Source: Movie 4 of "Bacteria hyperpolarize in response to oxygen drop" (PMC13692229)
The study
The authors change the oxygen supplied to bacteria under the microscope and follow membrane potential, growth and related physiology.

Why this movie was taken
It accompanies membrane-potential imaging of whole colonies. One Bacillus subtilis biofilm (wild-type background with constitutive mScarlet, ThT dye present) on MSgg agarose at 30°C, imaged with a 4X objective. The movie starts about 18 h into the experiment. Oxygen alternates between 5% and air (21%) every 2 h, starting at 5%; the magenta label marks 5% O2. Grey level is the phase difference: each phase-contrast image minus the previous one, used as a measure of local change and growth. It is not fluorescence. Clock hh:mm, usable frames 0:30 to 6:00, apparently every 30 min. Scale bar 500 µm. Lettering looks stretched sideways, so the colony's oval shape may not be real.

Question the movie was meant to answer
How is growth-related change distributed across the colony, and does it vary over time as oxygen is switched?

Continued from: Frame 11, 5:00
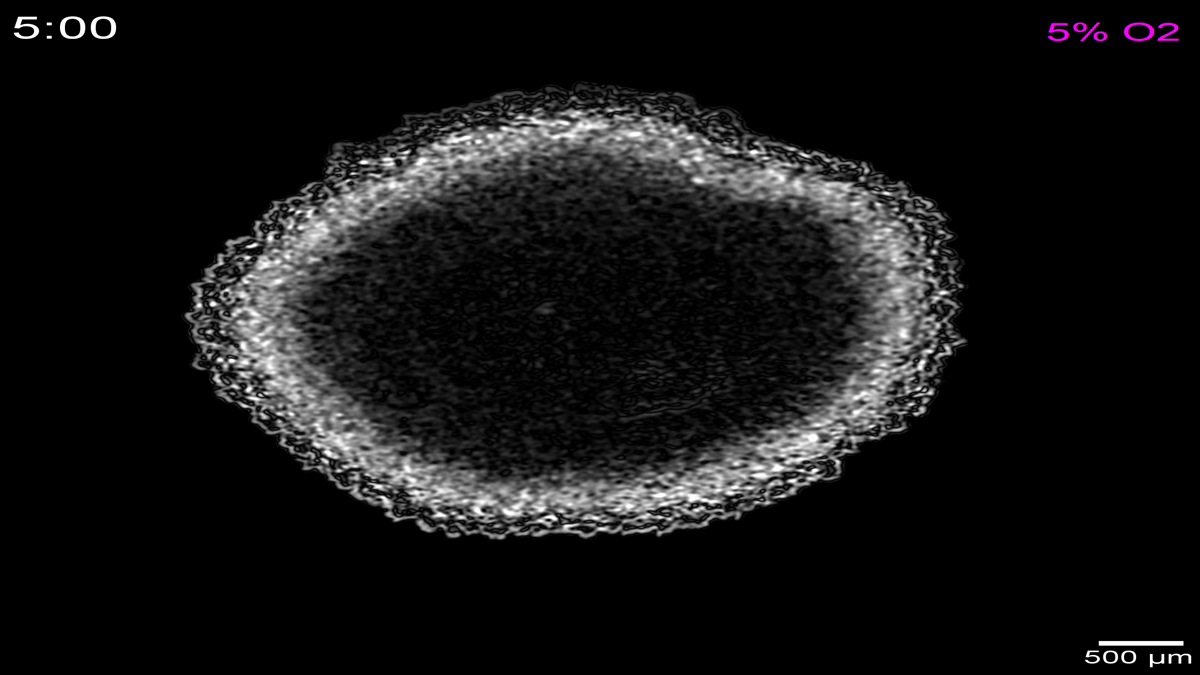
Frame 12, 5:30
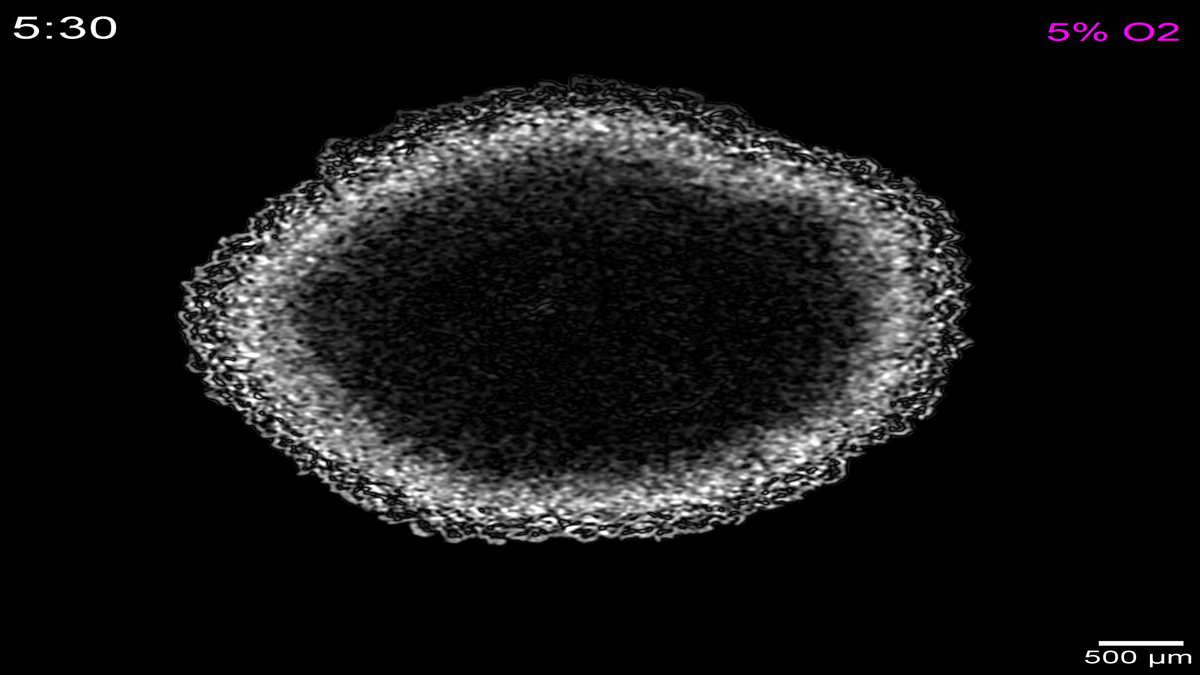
The biofilm's peripheral cells hold their partial recovery late in the second 5% oxygen period rather than speeding up further. The belt keeps about the same strength and moves outward with the rim, which gains roughly another 50 µm on its most advanced flank. The active population therefore seems tied to distance from the advancing edge: as new cells extend the margin, those left behind probably slow down where oxygen and nutrients run shorter.

The first 5% period was different, because the belt was still rising at 1:30. This plateau weakens the idea that outer cells repeat the same adjustment each time, and fits an older colony with less nutrient in reserve, or a damped rhythm.

The deepest interior cells stay almost static, and the trace of activity near the belt has not spread inward. Lines along the larger patch fade while fine stripes mark the smaller one, which probably reflects small mechanical shifts. The coming return to air will test whether these inner cells can still respond.

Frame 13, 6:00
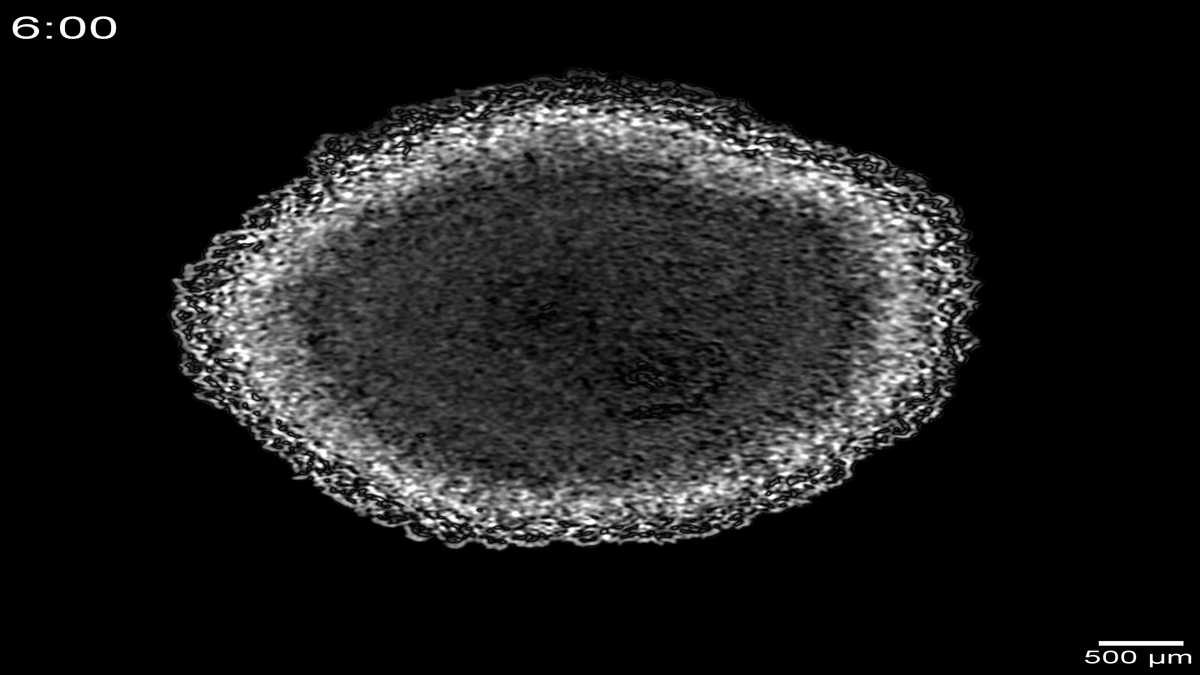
The biofilm's interior cells respond again as air returns, so two hours of near-silence at low oxygen had not left them unable to change. Activity rises from almost zero to a low, nearly even level across most of the interior, and most fine dark contours vanish, which would fit most inner regions now changing in the same direction. A similar interior rise came at 2:00, so its recurrence strengthens the case for an oxygen-linked response.

Oxygen enters from the gas above, so it could reach inner cells everywhere at once and revive respiration; nutrient relief would more likely spread inward from the margin. In the companion ThT recording the cells behind the belt again lose signal, as at the first return of air, so a pure focus or brightness step is less likely. Changed cell volume or refractive properties, rather than growth, could still give such an even, abrupt rise.

The two central patches lag again, the larger one with dark contours marking near-zero change. The peripheral cells roughly hold their activity, and the rim gains about 50 µm on its flanks, close to its fastest pace. This continues an acceleration that began an hour earlier at 5%, so air may support it but did not start it.

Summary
This Bacillus subtilis biofilm probably grows mainly where outer cells get oxygen and nutrients first, while inner cells depend on what remains. Throughout the movie, change was strongest in a belt behind the rim, which advanced on each side flank by just under 0.5 mm from 0:30 to 6:00.

During the first 5% oxygen period, the belt strengthened from 0:30 to 1:30. When air arrived at 2:00, the interior became active almost evenly, except in two lagging central patches, and it reached its highest activity at 2:30. It then declined through 3:00 and 3:30 while air continued, leaving an inner band, as the belt roughly held. The second 5% period took the interior to near silence by 4:30 and weakened the belt, which partly recovered from 5:00. At 6:00, returning air again coincided with an even but weaker interior rise.

Oxygen probably influences the interior, but aging, nutrient depletion or a growth rhythm must also act, because activity changed at constant oxygen.

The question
Partly answered. The distribution is clear: change peaks in a peripheral belt in every frame, while the interior is weaker and more variable. It also varies over time. The interior rises at both switches to air (2:00, 6:00) and falls at the one observed switch to 5% (4:00, silent by 4:30), whereas the belt persists without a consistent response.

The same oxygen level gave different interiors (0:30 versus 4:30), and there is no constant-oxygen control, so causation is unproven. In the companion ThT recording of this colony, cells behind the belt lose signal at both returns of air and regain it at the switch to 5%, so membrane physiology probably shifts as well. Phase difference can also reflect refractive, packing or focus changes, and it appears to be unsigned. The movie therefore maps optical change clearly, but growth only indirectly.

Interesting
1. The rim's advance was not constant: it rose from about 75 µm/h at 1:00 to nearly 100 µm/h from 2:00 to 3:00, fell to about 65 µm/h at 4:30, and returned to about 100 µm/h at 6:00. Each turn began before the gas switched, so a growth rhythm or slow adaptation may set the pace, with oxygen adding to it; matrix swelling may also drive spreading. I am fairly sure of the speeds, unsure of the cause. Constant-oxygen controls, other switching periods and matrix mutants would test this.

2. The inner band at 3:30 overlaps the outer side of the quiet ring of 0:30, and a ThT-bright ring lies there during air in the companion recording. Cells left behind by the growing margin might respond differently to air, or the sign of the optical change might shift there. Confidence is low. Signed differences, mScarlet thickness profiles and an oxygen sensor would separate these.

3. Two central patches lagged through both rises to air, and the larger one intermittently showed shifting lines. They may contain sporulating or starved cells, or folded, partly detached biofilm. In other B. subtilis colonies, sporulation spreads from within while a narrow front of growing cells sustains expansion, to an extent that depends strongly on strain [PMC12919038]. I am confident the patches differ, but not why. Sporulation reporters and optical sectioning would help, as would a spo0A mutant, although it would also disrupt matrix production.

